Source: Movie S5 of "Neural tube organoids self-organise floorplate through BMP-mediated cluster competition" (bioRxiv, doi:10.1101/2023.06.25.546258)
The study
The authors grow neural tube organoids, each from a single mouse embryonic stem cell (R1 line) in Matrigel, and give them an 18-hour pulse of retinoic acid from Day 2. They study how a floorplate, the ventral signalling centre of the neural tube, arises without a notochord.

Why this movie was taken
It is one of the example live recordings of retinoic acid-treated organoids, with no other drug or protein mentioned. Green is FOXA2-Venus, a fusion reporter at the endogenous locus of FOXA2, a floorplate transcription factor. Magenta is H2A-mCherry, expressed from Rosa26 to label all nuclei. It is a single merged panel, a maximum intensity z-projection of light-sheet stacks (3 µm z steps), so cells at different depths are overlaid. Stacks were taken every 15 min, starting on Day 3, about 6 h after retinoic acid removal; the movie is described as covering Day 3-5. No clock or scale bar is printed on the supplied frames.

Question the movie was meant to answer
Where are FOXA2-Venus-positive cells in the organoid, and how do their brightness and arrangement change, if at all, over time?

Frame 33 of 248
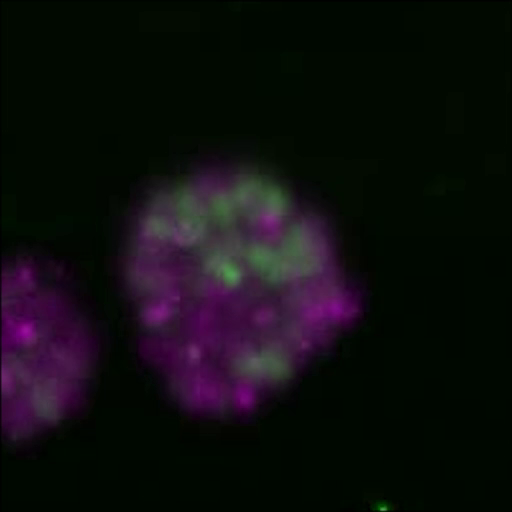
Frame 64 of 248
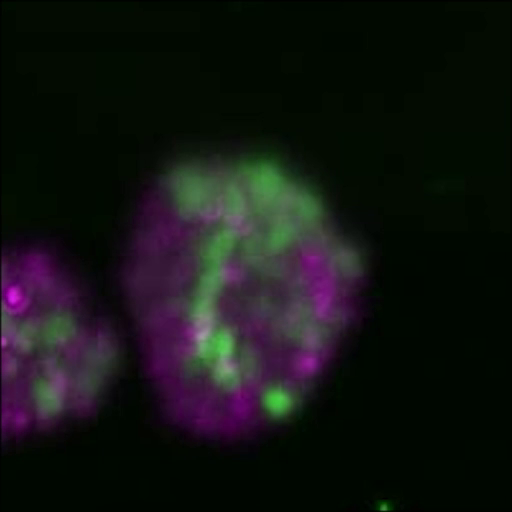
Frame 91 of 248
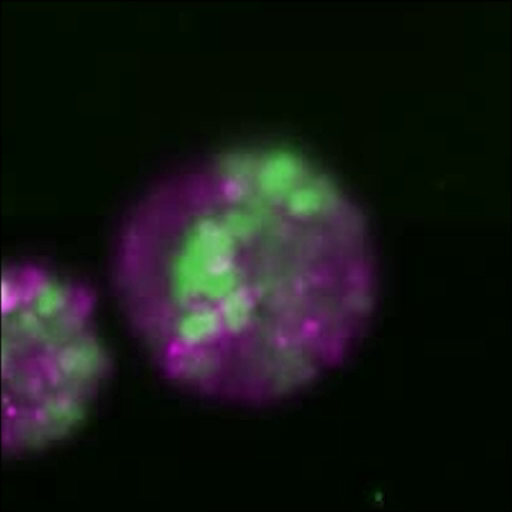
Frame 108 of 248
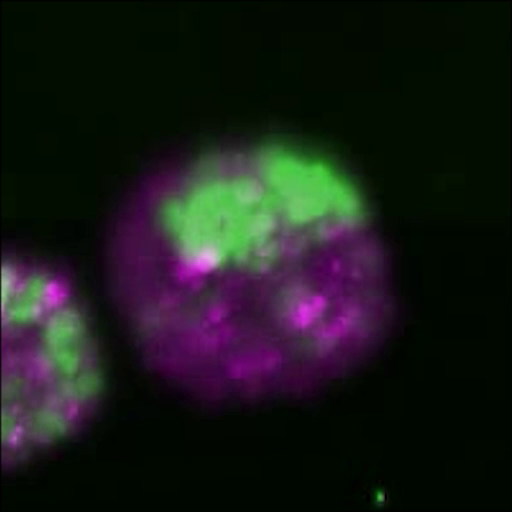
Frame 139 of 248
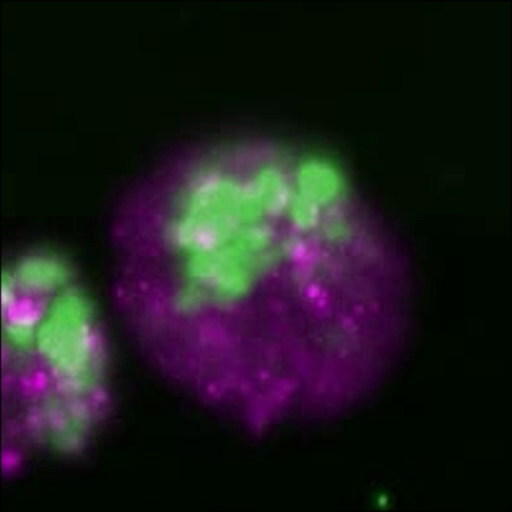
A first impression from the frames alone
Widespread weak FOXA2 disappears as the dominant cluster becomes bright. Seen: many weakly positive nuclei fill the half away from the cluster at frames 71-85. They are faint by frame 99 and nearly gone by frames 106-113, over the same hours in which the cluster saturates and condenses. Inference: this resembles winner-takes-all resolution, in which strong cells suppress FOXA2 elsewhere through a diffusible inhibitor (BMP-family signalling is one candidate), rather than sorting alone. Cell-autonomous decay after the retinoic acid pulse in cells that missed a threshold is the main alternative.

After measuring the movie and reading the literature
Weak floorplate-marker signal fades as bright cluster forms
In this organoid the dim FOXA2 signal outside the forming floorplate cluster falls over roughly ten hours, faster than growth alone would dilute it; this fits the cluster competition the authors already report, but no single dim cell could be followed until it went dark, and the cause of the fading is untested here.

Three tests would decide why dim FOXA2 cells fade: following them in 3D, removing the bright cluster, and blocking BMP during filming. None can be run on these files, so the cause is untested here. My own 2D tracking did not settle even whether cells fade in place.

The fading itself is real in this organoid. In its green-only version (Movie S6) the median signal outside the cluster fell from 51 display units at frame 81 to 18 at frame 111, and the area above 40 units fell from 22,002 to 6,726 pixels. In the half opposite the cluster, that area went from 66% to 14%, and to 4-5% by frames 126-131. Every fifth frame is a repeat, so frames 71-113 are about 8.4 hours. Bleaching is unlikely: nuclear mCherry was flat and the neighbouring organoid brightened.

The median signal rises and falls in 3 of 3 organoids, but the case for active loss is uneven. Growth accounts for about 21% of the rate here, 41% in S1/S2 and 74% in S3/S4. Absolute weak area falls steadily in 2 of 3.

Sorting seems a minor cause here, on limited evidence. One patch in Movie S2 faded without approaching its cluster. None of 19 weak tracks joined the cluster, but only 2 dimmed by over 30% and none was followed to darkness. Track slopes were similar before and during the fall. Two intermediate cells did join the cluster and brighten, as did one bright isolated cell move into it.

Winner-takes-all is compatible with the movie, not shown by it. Loss began 9.5, 16 and 25.5 hours into filming, against a strict clock from retinoic acid removal, but trailed bright-cluster growth by 1.75 to 17 hours. In S3/S4 weak signal fell while three clusters coexisted, though much of that fall is dilution. Stage-dependent intrinsic shut-off remains open; the paper itself reports 14 of 52 single clusters vanishing.

The source paper already makes the main claim: scattered FOXA2 resolves into clusters, and BMP4 from FOXA2-positive cells suppresses FOXA2 in others, supported by pSMAD staining and BMP perturbation of organoid populations. Its Figure 2D shows this organoid as the sorting example and plots two clusters; the dim cells are visible but I found no measurement of them. Its Discussion leaves the role of FOXA2 level open.

What remains new is small: a measured fall of weak FOXA2 in one 'sorting' organoid. Tracking dim cells in the original 3D stacks, with and without LDN193189, would test whether that is a separate step.

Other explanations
1) Cell-autonomous decay after the RA pulse: about 30-35% as main cause. For: 14 of 52 single-cluster organoids in the paper lose the only cluster; variable lag. Against a strict clock: loss starts at 16.25, 9.5 and 25.5 h in 3 organoids, later in the neighbour; intrinsic size- or stage-dependent timing survives. 2) Sorting or brightening of weaker cells into the cluster: about 15-20% as main cause here, more in S3/4. For: bright area doubles as weak area falls, and in S3/4 bright area rises 1,334 to 10,242 px (f31-f61) while weak area drops; two intermediate tracks joined; paper labels this organoid 'Sorting'. Against: 0 of 19 weak tracks joined; S2 patch faded without approach. 3) Dilution by growth: about 21% of the rate in S5/6, 41% in S1/2, 74% in S3/4. 4) Bleaching, focus, scaling: under 5%; neighbour brightens and mCherry is flat, though a debris spot dimmed transiently. 5) Rotation to a deeper side: under 5%; mCherry flat. 6) Selective death: about 5%; mCherry specks seen, not linked to weak cells.

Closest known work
Nearest, opened: the source preprint 10.1101/2023.06.25.546258. Same: FOXA2 loss alongside surviving clusters and the same BMP mechanism. Different: it counts and plots clusters, not weak scattered cells. Left as new: only a measurement of the weak-signal fall in an organoid shown as the sorting example. PMC8159931 (opened, passages): human neural tube organoids, FOXA2 scattered first, patterned later, area about 50% when scattered and 20% when patterned; I found no tracking of loss in single organoids in the passages read. PMC9033300 (opened, passages): gastruloid endoderm by flow, sorting and state transitions; different tissue and signal. PMC5702072 (abstract only): gastruloids localise Brachyury to one pole. The journal version of the preprint was not found.

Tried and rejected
Bleaching, scaling, focus loss. A step at f88-89: only f89 dips. A travelling front: none seen. A universal post-RA clock: onset differs by up to 16 h across 3 organoids. Tight coupling to bright-cluster growth: lag varies 1.75-17 h. Blob tracking as proof of in-place fading: failed to decide (2 of 19 dim over 30%; slopes alike before and during the fall). Blob counts in the region: noisy, 12 (f81), 7 (f91), 8 (f101), 9 (f111), not used.

